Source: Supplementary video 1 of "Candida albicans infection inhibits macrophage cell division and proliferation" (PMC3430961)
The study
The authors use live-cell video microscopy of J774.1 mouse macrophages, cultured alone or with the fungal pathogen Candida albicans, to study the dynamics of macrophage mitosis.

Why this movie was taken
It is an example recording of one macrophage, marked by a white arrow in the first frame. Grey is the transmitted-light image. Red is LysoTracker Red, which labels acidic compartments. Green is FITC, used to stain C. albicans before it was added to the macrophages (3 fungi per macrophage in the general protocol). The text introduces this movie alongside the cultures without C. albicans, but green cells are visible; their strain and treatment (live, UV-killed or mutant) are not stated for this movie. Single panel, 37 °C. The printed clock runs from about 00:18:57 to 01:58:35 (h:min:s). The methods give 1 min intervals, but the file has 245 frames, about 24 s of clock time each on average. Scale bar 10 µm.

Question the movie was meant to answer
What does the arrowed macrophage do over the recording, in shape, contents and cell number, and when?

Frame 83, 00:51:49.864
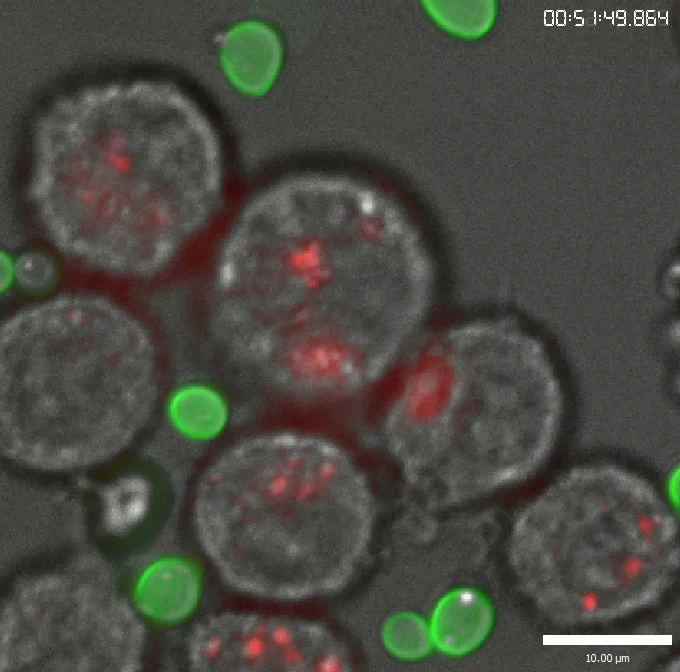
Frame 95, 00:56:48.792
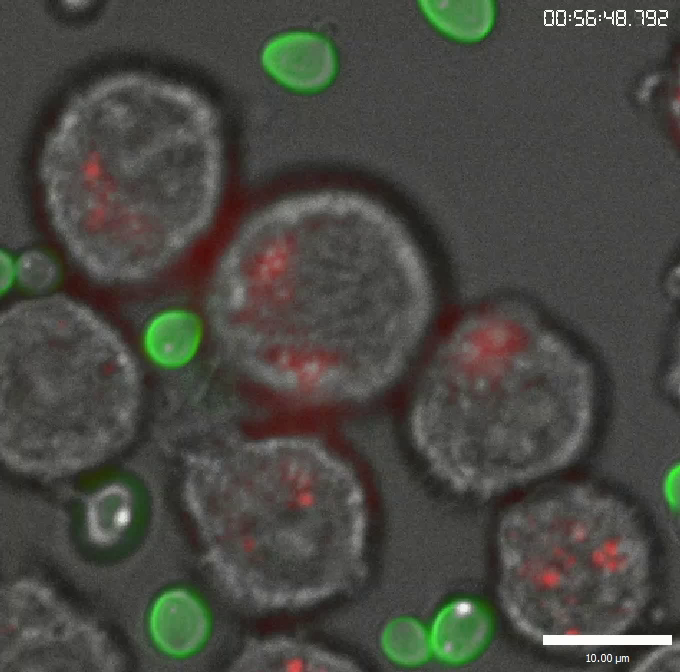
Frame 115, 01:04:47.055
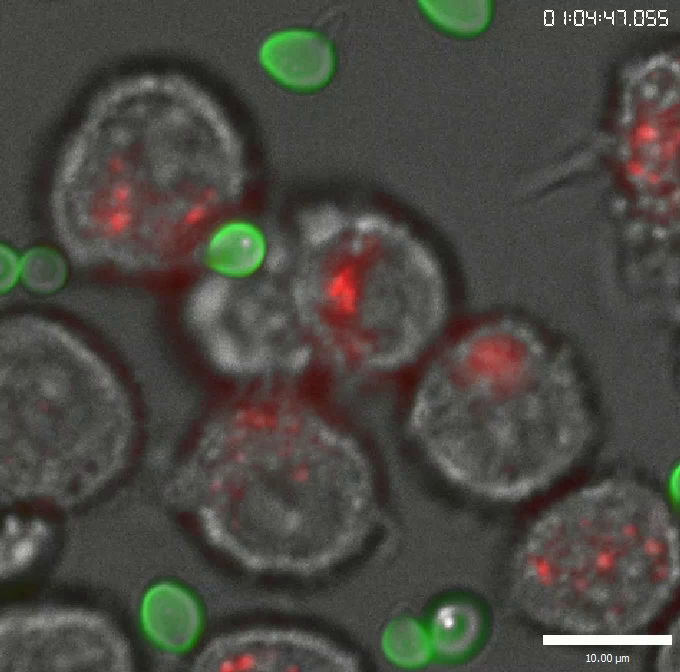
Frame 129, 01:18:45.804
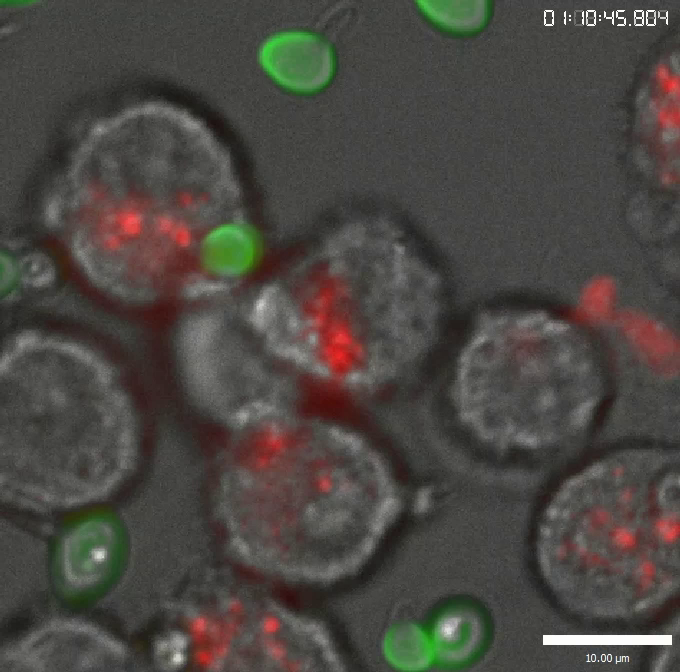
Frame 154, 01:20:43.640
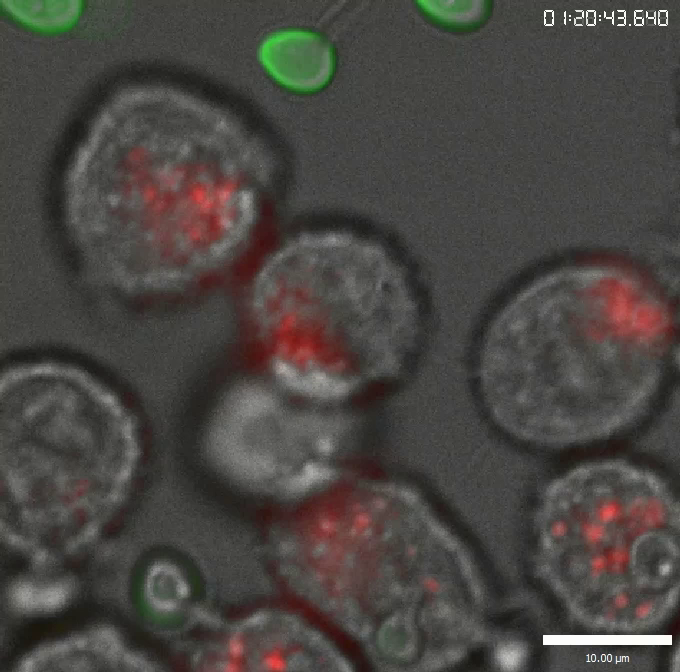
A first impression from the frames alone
Acidic vesicles in three adjoining cells turn toward the blebbing daughter after cleavage. Seen: at frame 98 the lower macrophage's LysoTracker puncta are scattered. By frame 105 they are massed at its contact with the dividing cell, and they stay biased there to about frame 147. The upper neighbour's vesicles also shift to its side facing the dividing cell and yeast, and the sharper sister's band faces the same place. The right-hand neighbour does not do this. Inference: a blebbing post-mitotic cell may draw contact-dependent polarity from phagocytic neighbours, perhaps as brief mistaken probing of a cell that looks like dying prey. The lodged yeast could explain the upper neighbour, but does not obviously explain the lower one. Chance, tilt or focus remain possible in one event.

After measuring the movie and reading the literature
Neighbours' acidic vesicles: no shared turn at cleavage
When one macrophage divided, only one of three measurable adjoining cells newly turned its acidic vesicles toward the blebbing daughter; one already faced that way and one turned away, so this single division does not show that the daughter attracted them.

What cannot be tested comes first. There is one division, one focal plane, fungi throughout and no cell-death label, and no other movie could be opened. Why vesicles moved is therefore untested.

A macrophage cleaves at about frames 102-105, leaving a sharp daughter and a paler, defocused one that blebs briefly. The first reader saw the acidic vesicles of adjoining cells turn toward the blebbing daughter, as if phagocytes mistook it for dying prey.

Of three adjoining cells that can be measured, one newly turns, one is unchanged and one turns away.

The lower cell looks convincing in stills: about 60% of its vesicle signal lies in its upper half at frame 98, and 86-96% at frames 105-107. But frame 98 is a dip. At frames 77-87, with a gap still visible, the upper half held 94-97%, and vesicles lay on the upper side even at frames 1-21. Mean displacement toward the dividing cell was 0.39 of a radius at frames 75-95 and 0.38-0.39 afterwards. A quick rise as the cell stretches into contact is seen, and a small contact effect stays possible.

The right cell faced the undivided mother in 90% of frames 40-97 and the paler daughter in none of frames 105-127. It adjoins the other daughter, so it is only a weak negative.

The upper cell does turn, from -0.17 to +0.29, and its step at cleavage is among the largest in its record: 5 of 87 break times match or beat it. A yeast docks on it at the same time and is later swallowed. Yet the vesicles point nearer to the daughter than to the yeast through frames 104-131. Yeast uptake is thus a possible cause, not a demonstrated one, and this cell is the main evidence for the first reader.

A cell that does not touch the dividing one also drifts into line, from 0% to 57% of frames. Clusters wander, so chance alignment of one or two cells is easy. Against pure chance, two of three adjoining cells faced the mother in most frames before cleavage, more often than for other cell pairs tested. That would be a bias unconnected with blebbing.

The sister's red band belongs to the dividing cell. The paler daughter is not engulfed and later looks normal.

The paper does not discuss vesicles or neighbours, and both its stills show other fields. The nearest opened paper shows J774 lysosomes delivered at contacts with dead adipocytes; vesicles turning to a living dividing neighbour would be new, but this movie does not establish it.

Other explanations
1. Bias toward the rounded dividing cell BEFORE cleavage, unrelated to blebbing: about 17%. For: lower and right cells within 45 degrees in 83% and 90% of frames 40-97. Against: the upper cell, also adjoining, 0%; right cell turns away while still adjacent; 2 of 3 cells, one mother, autocorrelated.
2. Attraction to the blebbing daughter (first reader): about 8%. For: upper cell turns at cleavage and points nearer the daughter than the yeast; lower cell rises from 98 to 107. Against: lower cell polarised earlier, right cell turns away (it abuts the sharper sister rather than the paler daughter, so it is a weak negative), lower bias outlasts blebs, daughter never engulfed and later has normal red granules.
3. Focus, tilt or overlap as main cause: about 7%. For: measured red rises at frame 100 in the lower (1.71 to 3.09) and upper (1.44 to 2.58) cells; the paler daughter is defocused; frame 98 depends on the mask. Against: puncta lie inside the lower cell's outline; sharpness steady at 46-54.
Upper cell alone, yeast uptake as cause: about 45%. For: docking at 98-102, granules near the phagosome at 140-147. Against: angles above. My first hand-read yeast position was too coarse; measured, yeast and daughter directions differ by 4-37 degrees.

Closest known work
Nearest: PMC4878183 (opened at passages): J774 macrophages deliver lysosome contents at contacts with dead adipocytes, about five times less onto live ones. Same: cell line, lysosomes at a cell contact. Differs: large dead targets, no division.
PMC3149597 (opened at passages): NK and iNKT cells polarise centrosome and secretory lysosomes to recognised targets. Differs: killer cells.
PMC6639393 (opened at passages): interphase cells take up post-abscission midbodies by a phosphatidylserine/integrin route. Differs: free midbodies, no vesicle turning.
PMC3305454 (opened at passages): same group; FITC-stained C. albicans co-localises with LysoTracker in phagosomes. Relevant to the upper cell.
PMC3430864 (opened at passages): same group; expulsion then mitosis; no neighbour polarity in those passages.
Left as new if real: vesicles turning to a living dividing neighbour. No paper on it in searches 9, 10, 14-16, 21-23, 26; this movie does not establish it.

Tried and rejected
Diffuse against punctate red: same conclusion. Mask radius: lower cell stable at 77-87 and 102-107, mask-sensitive at 97-98 and at 110-112 (0.08 to 0.59 at frame 112). Break-time ranks: upper 5/87, lower 26/87, right 43/61, lower-right 26/87. Bias to other cells: within 45 degrees in 0-50% of frames over 7 ordered pairs; upper to left 50%, the others 0-25%; the left cell was a target only. Yeast as full explanation of the upper cell: weakened by measured angles. Tracking is approximate when cells deform.

